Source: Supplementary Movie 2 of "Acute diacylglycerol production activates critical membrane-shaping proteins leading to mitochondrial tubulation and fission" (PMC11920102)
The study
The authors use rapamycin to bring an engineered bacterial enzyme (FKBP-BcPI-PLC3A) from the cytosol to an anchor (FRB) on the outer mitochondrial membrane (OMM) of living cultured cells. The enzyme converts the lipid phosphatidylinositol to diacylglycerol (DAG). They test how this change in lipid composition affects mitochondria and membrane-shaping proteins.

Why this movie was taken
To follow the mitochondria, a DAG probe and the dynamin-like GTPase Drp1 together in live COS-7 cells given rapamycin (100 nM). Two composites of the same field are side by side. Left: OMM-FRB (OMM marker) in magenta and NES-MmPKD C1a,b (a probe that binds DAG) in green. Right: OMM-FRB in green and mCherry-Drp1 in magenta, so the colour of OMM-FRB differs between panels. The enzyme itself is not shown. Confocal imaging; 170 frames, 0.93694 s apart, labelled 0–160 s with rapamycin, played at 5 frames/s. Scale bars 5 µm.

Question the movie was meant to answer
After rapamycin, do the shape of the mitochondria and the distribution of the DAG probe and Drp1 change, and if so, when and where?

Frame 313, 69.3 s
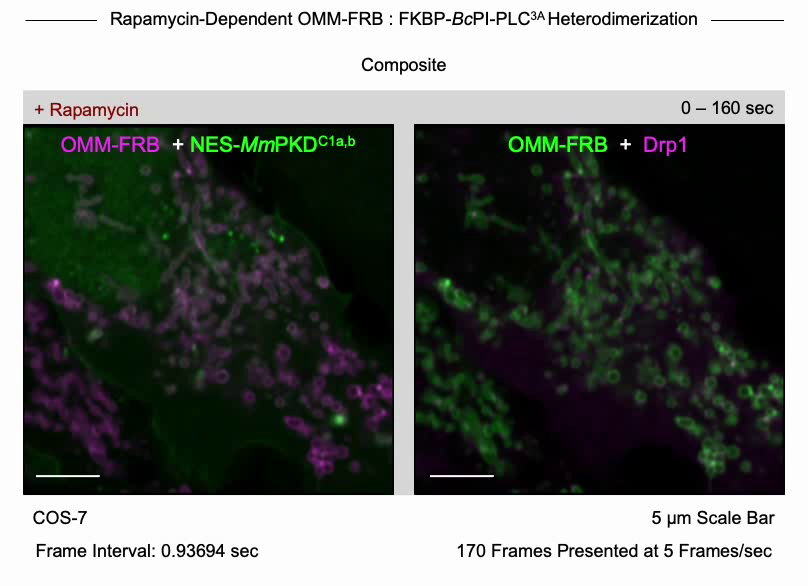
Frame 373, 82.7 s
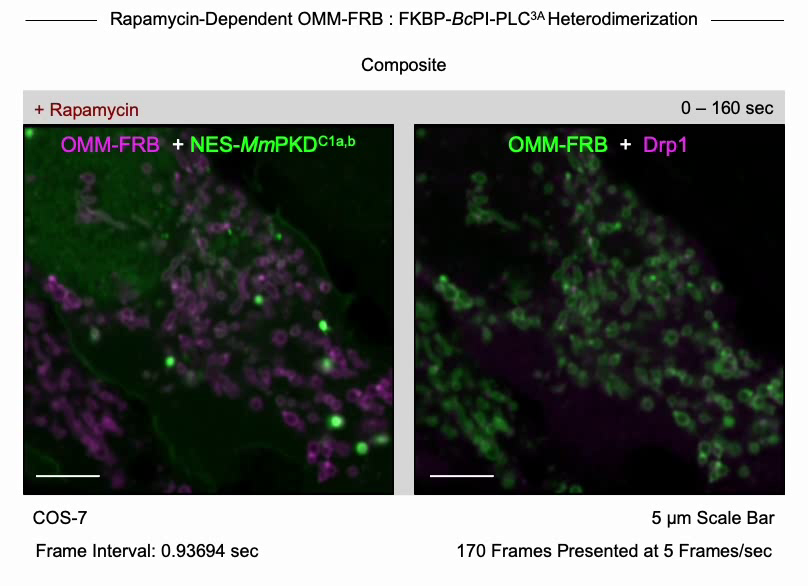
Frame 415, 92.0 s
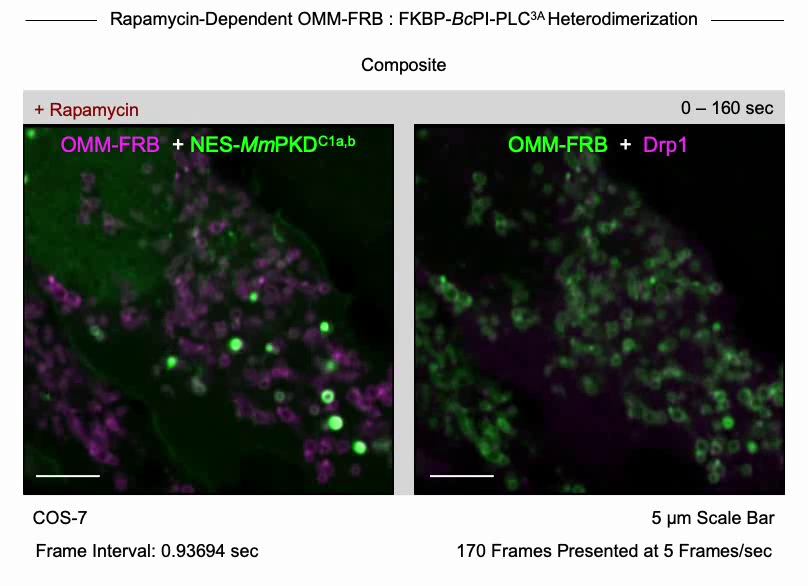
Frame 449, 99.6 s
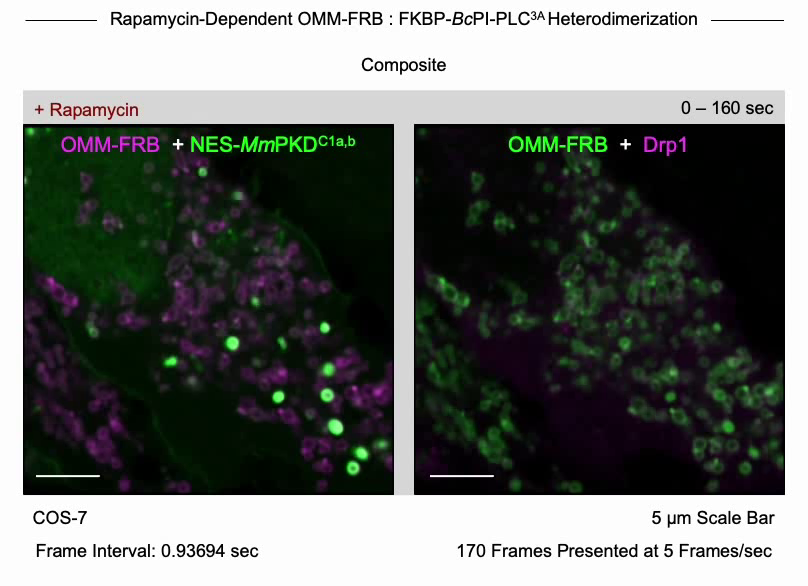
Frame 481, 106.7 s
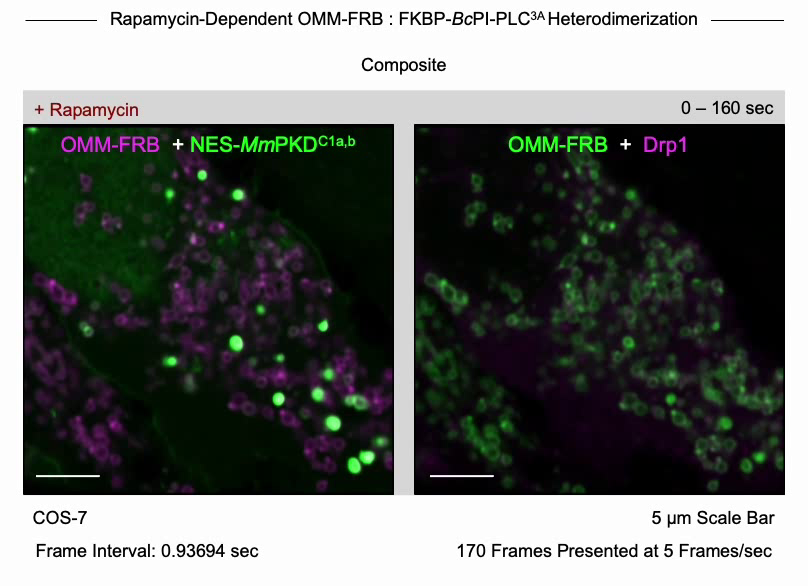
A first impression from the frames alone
Mitochondria gain bright DAG probe one at a time, switch-like, while adjacent rings with the same anchor stay dark. Seen: from about 66 s single bodies go from faint to intense within a few seconds, while OMM-FRB rings almost touching them stay unlabelled for tens of seconds. By 160 s only a minority are bright. A uniformly anchored enzyme acting on a uniform substrate would predict a graded rise across all mitochondria. Inference: once fission cuts the network, each fragment has its own lipid budget and may cross a threshold through cooperative tandem-C1 binding, product-stimulated enzyme, variable PI supply from ER contacts, or outer-membrane rupture. Fragmentation could itself allow the heterogeneity by stopping lipid from mixing along the network.

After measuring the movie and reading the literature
Mitochondria light up for DAG one by one
In one cell whose mitochondria were all given a lipid-cutting enzyme, a minority of mitochondria filled with a diacylglycerol sensor within about five seconds each, at scattered times, while neighbours stayed dim; the paper already reports the bright subset, but not this timing.

The cause cannot be tested here: no movie carries an ER, PI-supply or intermembrane-space marker, and no second timed recording has the probe. The observation itself stands, in one cell.

Movie 1 shows the same cell as Movie 2 with the enzyme in its own panel. From about 67 s, single rounded mitochondria go from background to intense probe label. In 40 of 54 tracks that passed filters favouring clear steps, the median 20-80% rise was 4.9 s; later events were slower. Onsets were scattered from about 70 to 150 s. By 159 s, 25 of 88 rings were bright, 44 of 88 near background and a few intermediate. Bright and dark rings lie about 1.6 um apart, centre to centre.

Drift into focus cannot explain the 28 of 40 bodies that already showed anchor and enzyme; it is undecided for 12. Enzyme did not differ between bright and dark rings at 155 s, nor before onset in the 16 bodies that could be matched. An earlier test on 26 bodies suggested lower enzyme in future bright bodies, but its controls were centred differently. A weak regional order exists, and bright neighbours did not appear to seed new events.

All mitochondria carry a faint label early. The still-dark ones then fade with the cytosol at a ratio near 1.5, while total signal changes by about -8%. This suggests that early winners drain a limited probe, so 'dark' need not mean 'no DAG'. Saturation, unknown offset and bleaching weaken that inference.

A nonlinear step in DAG or in probe binding is my best inference: mutating C1a alone largely removes bright label, and dead enzyme gives none. Outer-membrane rupture stays open: most profiles lack a dark centre, but enzyme profiles do too, and some bodies are rings. Fission as a requirement has mixed support: one Drp1-knockout network is evenly and weakly labelled, another cell has bright bodies.

The paper already states that a subset of mitochondria becomes enriched in DAG, offers uneven PI re-supply, clearance or interleaflet accumulation, and shows this cell as 'Selective Enrichment of the DAG Biosensor'. Zewe et al. saw mitochondrial DAG label begin evenly and resolve into puncta, and warned of probe depletion. What is left as new is modest: per-mitochondrion timing, the enzyme comparison and the fading of dark rings, from a single recording.

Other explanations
1. Drift into focus: about 5% as general cause; possible for up to 12 of 40 bodies.
2. Enzyme copy number with smooth dose response: about 10-15%. No difference in 16 matched bodies or at 155 s, but the sample is small and display intensities are not calibrated.
3. Outer-membrane rupture or permeabilisation exposing inner or trapped DAG: about 20%, untested. For: fast all-or-little filling; DAG profiles centre-bright, with a central dip in only 3% of 112 rising and 0 of 62 plateau profiles; OMM-FRB signal on bodies rising 43 to 79. Against: visible probe rings in some bodies and HeLa; enzyme profiles are centre-bright too, so shape is not diagnostic; CFP rise may be GFP bleed-through; bulk TMRM and matrix calcium preserved, which does not exclude local outer-membrane rupture.
4. DAG phase separation or interleaflet lens: about 10%; proposed by the authors in part and by Zewe et al.; untested.
5. Display artefact: saturation flattens tops but does not create scattered onsets; repeated video frames were binned to about 0.94 s.

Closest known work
PMC11920102 (source, opened): the same bright subset in the same cell, with hypotheses. PMC7054989 (Zewe et al., JCB 2020, opened), nearest outside paper: split bacterial PI-PLC on the outer mitochondrial membrane with GFP-PKD1-C1ab; DAG 'appeared initially throughout the mitochondrial surface' then 'rapidly resolved into small puncta' of unknown nature; also notes that DAG-rich membranes may deplete the probe. Same: weak even label, then concentration. Differs: split enzyme, puncta rather than whole rounded mitochondria, no per-organelle timing. PMC11099152 (EMBO J 2024; search opening only, not opened): PI transfer and organelle lipid composition. What remains new: only the per-mitochondrion timing, the enzyme comparison and the fading of dark rings, in one cell.

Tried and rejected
Focus drift as general cause (28 of 40 present beforehand, 12 of 40 undecided). Enzyme as predictor: first test (n = 26) showed lower enzyme, discounted for centring bias; matched test (n = 16) showed no difference. Probe level before onset: percentile 0.63, P = 0.066, undecided. Spread from bright neighbours: measured the opposite way. Ring-versus-disc test of rupture: inconclusive. Movie 4: no probe. Movie 3: endpoint only; its puncta-overlap counts used approximate panel alignment and are not relied on.

